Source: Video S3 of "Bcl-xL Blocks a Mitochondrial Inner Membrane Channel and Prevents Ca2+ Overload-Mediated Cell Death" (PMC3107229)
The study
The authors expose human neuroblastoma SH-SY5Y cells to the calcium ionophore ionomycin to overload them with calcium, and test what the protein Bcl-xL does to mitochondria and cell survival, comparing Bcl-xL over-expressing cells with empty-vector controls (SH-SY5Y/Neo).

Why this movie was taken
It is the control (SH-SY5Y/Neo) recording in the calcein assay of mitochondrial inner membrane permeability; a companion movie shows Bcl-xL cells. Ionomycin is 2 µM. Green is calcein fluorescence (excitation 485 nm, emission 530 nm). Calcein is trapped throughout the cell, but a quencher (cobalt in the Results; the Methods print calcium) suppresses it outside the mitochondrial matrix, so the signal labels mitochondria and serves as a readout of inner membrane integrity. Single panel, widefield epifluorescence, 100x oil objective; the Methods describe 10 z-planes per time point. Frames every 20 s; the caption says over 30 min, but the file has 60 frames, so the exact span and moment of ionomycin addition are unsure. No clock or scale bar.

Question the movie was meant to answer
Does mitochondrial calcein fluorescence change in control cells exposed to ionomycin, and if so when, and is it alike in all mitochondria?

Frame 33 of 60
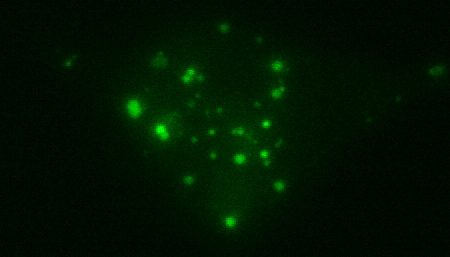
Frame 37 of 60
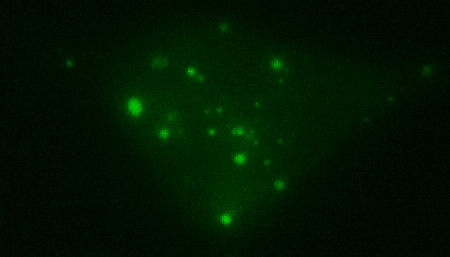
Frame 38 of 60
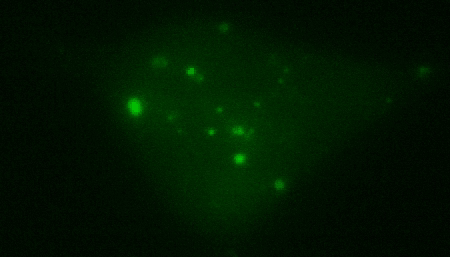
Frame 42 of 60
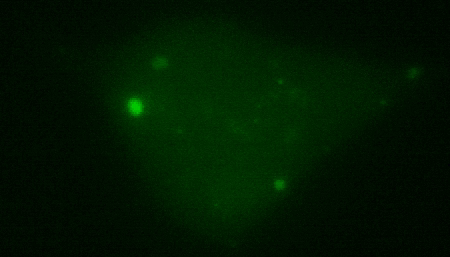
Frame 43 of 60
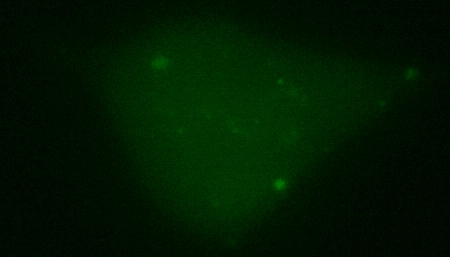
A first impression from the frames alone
Cell signal rises on release and is not re-quenched for minutes. The diffuse signal climbs as bodies disappear, steps up again when the largest body is lost at frame 43, then dims only slightly. Earlier measurement in the notes put the whole-cell rise above 40 percent and the diffuse gain at about three times the body signal lost. Simple redistribution cannot raise total signal, and effective cytosolic cobalt should have lowered it. Dye self-quenched by crowding and brightening on dilution, with too little free cobalt to quench it, would explain both. If so, body brightness under-reports dye content, and a partial leak could even raise it. Uncalibrated display scaling, cell thickening or change in out-of-focus collection could contribute.

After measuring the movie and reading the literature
Bursting dye-filled bodies brighten the whole cell
In one calcium-overloaded cell, total glow rose by about 40 percent as its bright dye-filled bodies emptied and then faded slowly over seven minutes, so escaped dye was not effectively darkened; why the total rose is untested.

The tests that would settle the cause, namely raw z-stack sums, graded dye and cobalt, and lifetime imaging, cannot be run on this compressed video. The one runnable test of the mechanism, single-body accounting, favours it in only 1 of 4 isolated releases. What follows concerns one cell.

Dye-filled bodies in this control neuroblastoma cell empty abruptly after ionomycin. The total signal, falling slowly to frame 26, then rises 41% between frames 31 and 43 while the bodies almost vanish; the diffuse gain is about 2.6 times the visible loss. Of ten frame steps with a substantial body loss, seven raise the total by more than 3 SD. The correlation of steps is 0.85, and none of 57 time-shifted controls reaches it. The best event is body 3 at frames 42-43: about 47k counts disappear and 135k appear across the cell, while far background and another intact body stay level.

Several results cut the other way. Two small isolated bodies released with no net rise beyond noise, and one with a net fall, though these are weak tests. Two rises came with little visible loss. The Bcl-xL movie brightens in the cytosol without losing bright bodies, but it is clipped and flickers, so it neither repeats nor refutes the finding.

Matching nine losses to Fig. 6e gives 24.8 s per frame, so the glow is followed for seven minutes. It fades 0.77% per frame, no faster than intact bodies earlier, 0.87%. Effective re-quenching is therefore not seen. The paper names calcium as quencher in Methods and cobalt in Results, so how much quencher was present is unknown.

The cause of the extra light is inferred, not shown. Dye dimmed inside the bodies and brightened on dilution is the leading single idea, at about 35%. Simultaneous release from dim or unresolved bodies (30%) and loss of cytosolic quenching (20%) are close behind. Display compression would need a gamma near 0.5, while comparison with the published traces favours linear with an offset. Whether all bodies are mitochondria is also unsettled: they are fewer and rounder than the TMRM networks.

The paper shows the glow in Fig. 6c and post-release climbs in traces of Fig. 6e, without comment in the passages read. Nearest opened work reports ionophore-related cobalt movement and calcein dequenching in cardiomyocytes. What remains is a modest caution for a common assay.

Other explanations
(a) Dye from dim, unresolved or out-of-focus compartments released at the same time: about 30% as main cause. For: +38k at 39-40 with 6k loss, +46k at 36-37 with 17k. Against: body 3 dominates the 42-43 step yet gives 2.9 to 1.
(b) Loss of cytosolic quenching (cobalt leaving, bound, or used up) unmasking dye already there: about 20%. For: S4 diffuse-to-body ratio goes 0.15 to 0.68 to 0.39 and up again without body loss; +29k at 26-27 with 3k loss. Against: otherwise the rise follows body losses, r = 0.85, above all 57 shifts.
(c) Compressive display or undocumented z-plane combination explaining all of it: about 15%; needs gamma near 0.5.
(d) Lamp, exposure or focus step: under 5% for 42-43; far background is flat and the lower-right body reads 88 then 87. 26-27 could be such a step.
Separate question, identity: bodies being endolysosomes and not mitochondria, about 20%. For: few tens of round bodies here, dense TMRM networks in S1 and S2. Against: elongated bodies round up in S4; heavy calcein loading fragments mitochondria elsewhere.

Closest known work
Nearest opened: PMC5487341 (passages), same calcein/cobalt assay with ionophores in cardiomyocytes; A23187 seems to move cobalt and EGTA then raises calcein signal (dequenching). Differs: ionomycin had no effect there, and no per-body budget in the passages read.
PMC8395297 (passages): calcein brightens before pore opening as TMRM quenching is relieved; same lesson that brightness is not content; different quencher, permeabilised hepatocytes.
PMC4879635 (passages): cobalt-calcein in fibroblasts, thread-to-ball change then calcein loss; heavy loading fragments mitochondria; no total-signal budget in passages read.
PMC3107229 (source, opened): shows the glow without discussing it.
PMC7895399: listing only, self-quenching method, not cellular. PMC1300362 not available.
Left as new: only a light budget of release in one cell, with one clear single-body excess. Dye brightening on release from vesicles is established knowledge.

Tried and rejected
General claim that each body yields excess light: rejected, 1 of 4 isolated releases. Rising yield with time (cobalt titration): not claimed, intermediate ratios unstable. Lamp step at 42-43: rejected. Gamma alone: needs about 0.5. Photon-transfer test: inconclusive. S4 as replicate: rejected, 82% of pixels at zero and total fluctuates.

